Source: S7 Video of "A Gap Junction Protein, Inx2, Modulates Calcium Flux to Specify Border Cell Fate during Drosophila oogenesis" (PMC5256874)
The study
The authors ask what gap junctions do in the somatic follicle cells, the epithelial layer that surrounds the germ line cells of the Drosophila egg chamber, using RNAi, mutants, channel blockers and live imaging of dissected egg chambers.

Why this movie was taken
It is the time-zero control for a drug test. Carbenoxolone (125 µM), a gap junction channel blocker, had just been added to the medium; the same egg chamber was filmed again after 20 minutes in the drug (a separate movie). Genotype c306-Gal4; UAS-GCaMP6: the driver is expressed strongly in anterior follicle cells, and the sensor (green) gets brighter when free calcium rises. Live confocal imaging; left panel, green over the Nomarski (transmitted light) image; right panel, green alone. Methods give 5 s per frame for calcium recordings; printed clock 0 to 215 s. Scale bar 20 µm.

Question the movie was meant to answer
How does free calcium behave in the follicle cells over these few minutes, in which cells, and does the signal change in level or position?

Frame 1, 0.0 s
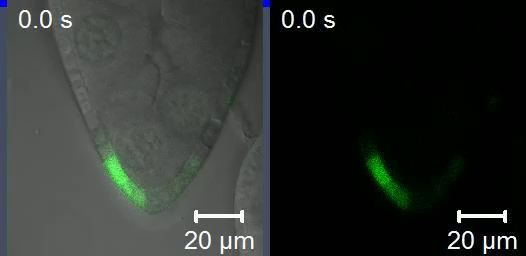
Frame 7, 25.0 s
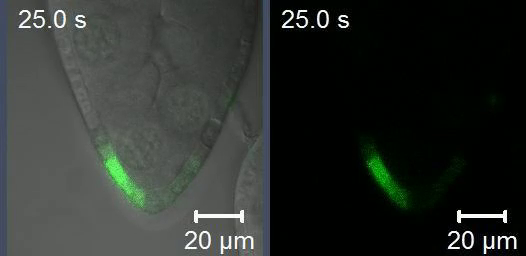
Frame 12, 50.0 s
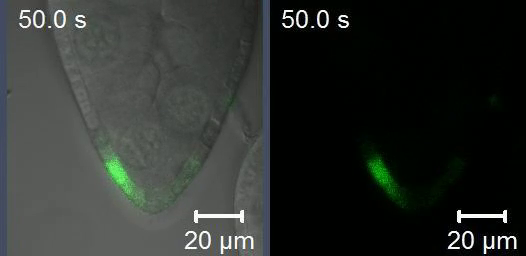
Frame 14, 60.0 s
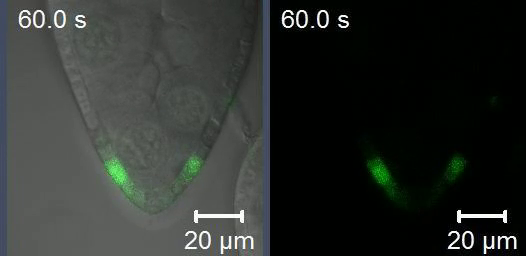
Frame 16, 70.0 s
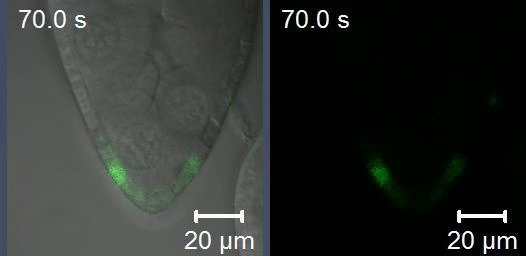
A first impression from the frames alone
The same flank responds first as a multi-cell domain and later as a probable single cell. At 0 to 35 s the core and the apex-side half are high together over about 25 µm. At 175 s only the core half fires, over about 11 µm, with a sharp edge where the first plateau stepped down, and the apex-side half gives only a weak, late rise. The core is about as bright in both events, so the loss is in how far the response recruits neighbours. Gap junction coupling is known to help neighbours share IP3 or calcium. My inference is that recruitment weakens within about 3 min of adding carbenoxolone, before cells lose the ability to fire. One pair of events cannot separate this from chance, refractoriness of the apex-side cell or a fall in IP3.

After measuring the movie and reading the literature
Same flank lights up wide, then narrow
In the cells covering one end of a fly egg chamber, a calcium flash first filled a stretch of about 23 micrometres and three minutes later only about 11, but one pair of flashes cannot show that the newly added gap junction blocker caused this, and three of four checks in these movies give no sign that it did.

What cannot be tested comes first. There is no vehicle time course, no dye coupling and no membrane marker, and the finding rests on one pair of events in one chamber. The cause of the change is therefore unproven.

The change itself is real. On one flank of the anterior follicle epithelium, calcium is high over about 23 µm at 0-35 s and over about 11 µm at 175-185 s. Both events share a sharp edge near 23 µm, probably a cell boundary. The core is only 10-15% lower the second time, while the apex-side neighbours fall from about 0.66 and 0.48 of the core to at most 0.25 and 0.05. Part of that remaining zone A signal may be glow.

Does the fresh carbenoxolone explain it? Three checks give no sign of that. The neighbour on the other side of the core rises as much in the second event (0.19-0.23 of the core) as in the first (0.13-0.23), well above its glow limit of 0.03. The right flank fires at 60 s and 110 s without narrowing (8.4, then 9.4 µm), though that test ends before the narrow event. In drug-free S3, one of two stretches that re-fired changed width, from about 10 to 15 µm.

The fourth check goes the other way: none of the five other movies shows the exact pattern, a core of equal height with fewer neighbours later. In S3 the narrow event was less than half as bright and the wide one was started by the neighbour, so it is not a mirror image, and the second S3 stretch kept its width. S9 looked like a match but involved a different site. In S8, after 20 minutes of drug, no new event is seen, so a drug effect does arise at some point.

Ordinary variation in which neighbours join is the best reading, at about 65%; early uncoupling has about 12%. Carbenoxolone stops wing disc oscillations at once (PMC5317010), so an early effect is possible, but it also lowers IP3-evoked release in endothelium (PMC9328419), so even that would not have to be uncoupling.

The source paper already reports random one- or two-cell starts with spread, and plots neighbouring cells of unequal height and duration. The figures viewed (Fig 5, S1, S5 and S7 Figs) contain no carbenoxolone panel. What is new is one unreported pair of events of a known kind (PMC8601605). A vehicle-matched series with marked membranes would decide.

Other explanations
(1) Early block of coupling by carbenoxolone: about 12%. For: S8, 20 min in drug, has no new event (largest deviation 14.7 at the start, about 1 late; S7 events 53-95); S4 inx2 RNAi, 1 event, stays 3.3 µm wide; 100 µM carbenoxolone stopped wing disc oscillations at once (PMC5317010); no drug-free movie shows the exact pattern. Against: posterior neighbour and right flank unchanged (but the right-flank test ends at 110 s, before the narrow event). (2) Drug lowering IP3-evoked release: about 5%. For: carbenoxolone at 100 µM, 5 min, did so in endothelium (PMC9328419). Against: the core keeps 85-90% of its height. (3) Refractory or store-depleted apex-side cells: about 10%. For: they had been bright for at least 35 s. Against: the core was bright longer and fired again. (4) Artefact of focus, drift or display: about 3%. Against: stable edge, drift at most 1 px. Remaining 5%: other, such as a nurse-cell signal. Separately, and compatible with any of these, the first event may be several overlapping firings rather than one recruited domain (about 25%), since its onset is off-film.

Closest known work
Nearest: PMC5256874 (source, opened): same tissue, random 1-2 cell starts and variable spread; left over is the comparison of two successive events on one flank in the first minutes of drug. PMC8601605 (opened): wing disc single-cell spikes, multicellular transients and waves set by PLC state and coupling; same principle, other tissue. PMC5317010 (opened): wing disc spikes, waves, refractory model; carbenoxolone stops oscillations at once; no narrowing described in the passages read. PMC9328419 (opened): carbenoxolone lowers IP3-evoked release itself. PMC8330916 (opened): same lab, restates random starts and spread. PMC2631599 (opened): inx2 antibodies reduce oocyte to follicle cell dye coupling.

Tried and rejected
Drift, large-scale saturation and repeated frames as the cause: rejected. Loss of spread on both sides: rejected. Narrowing of right-flank events with time: not seen, 2 events. S9 as a drug-free wide-then-narrow case: rejected, because the 18 µm² spot at 150 s lies outside the 70 µm² patch of the first event, which rose by only 6-7 units on average. S3 as an exact mirror image: withdrawn, because core heights and initiators differ. The dim 95-105 s spot as proof of refractoriness: not used. Literature searches found no report of narrowing events in the first minutes of carbenoxolone in this tissue.

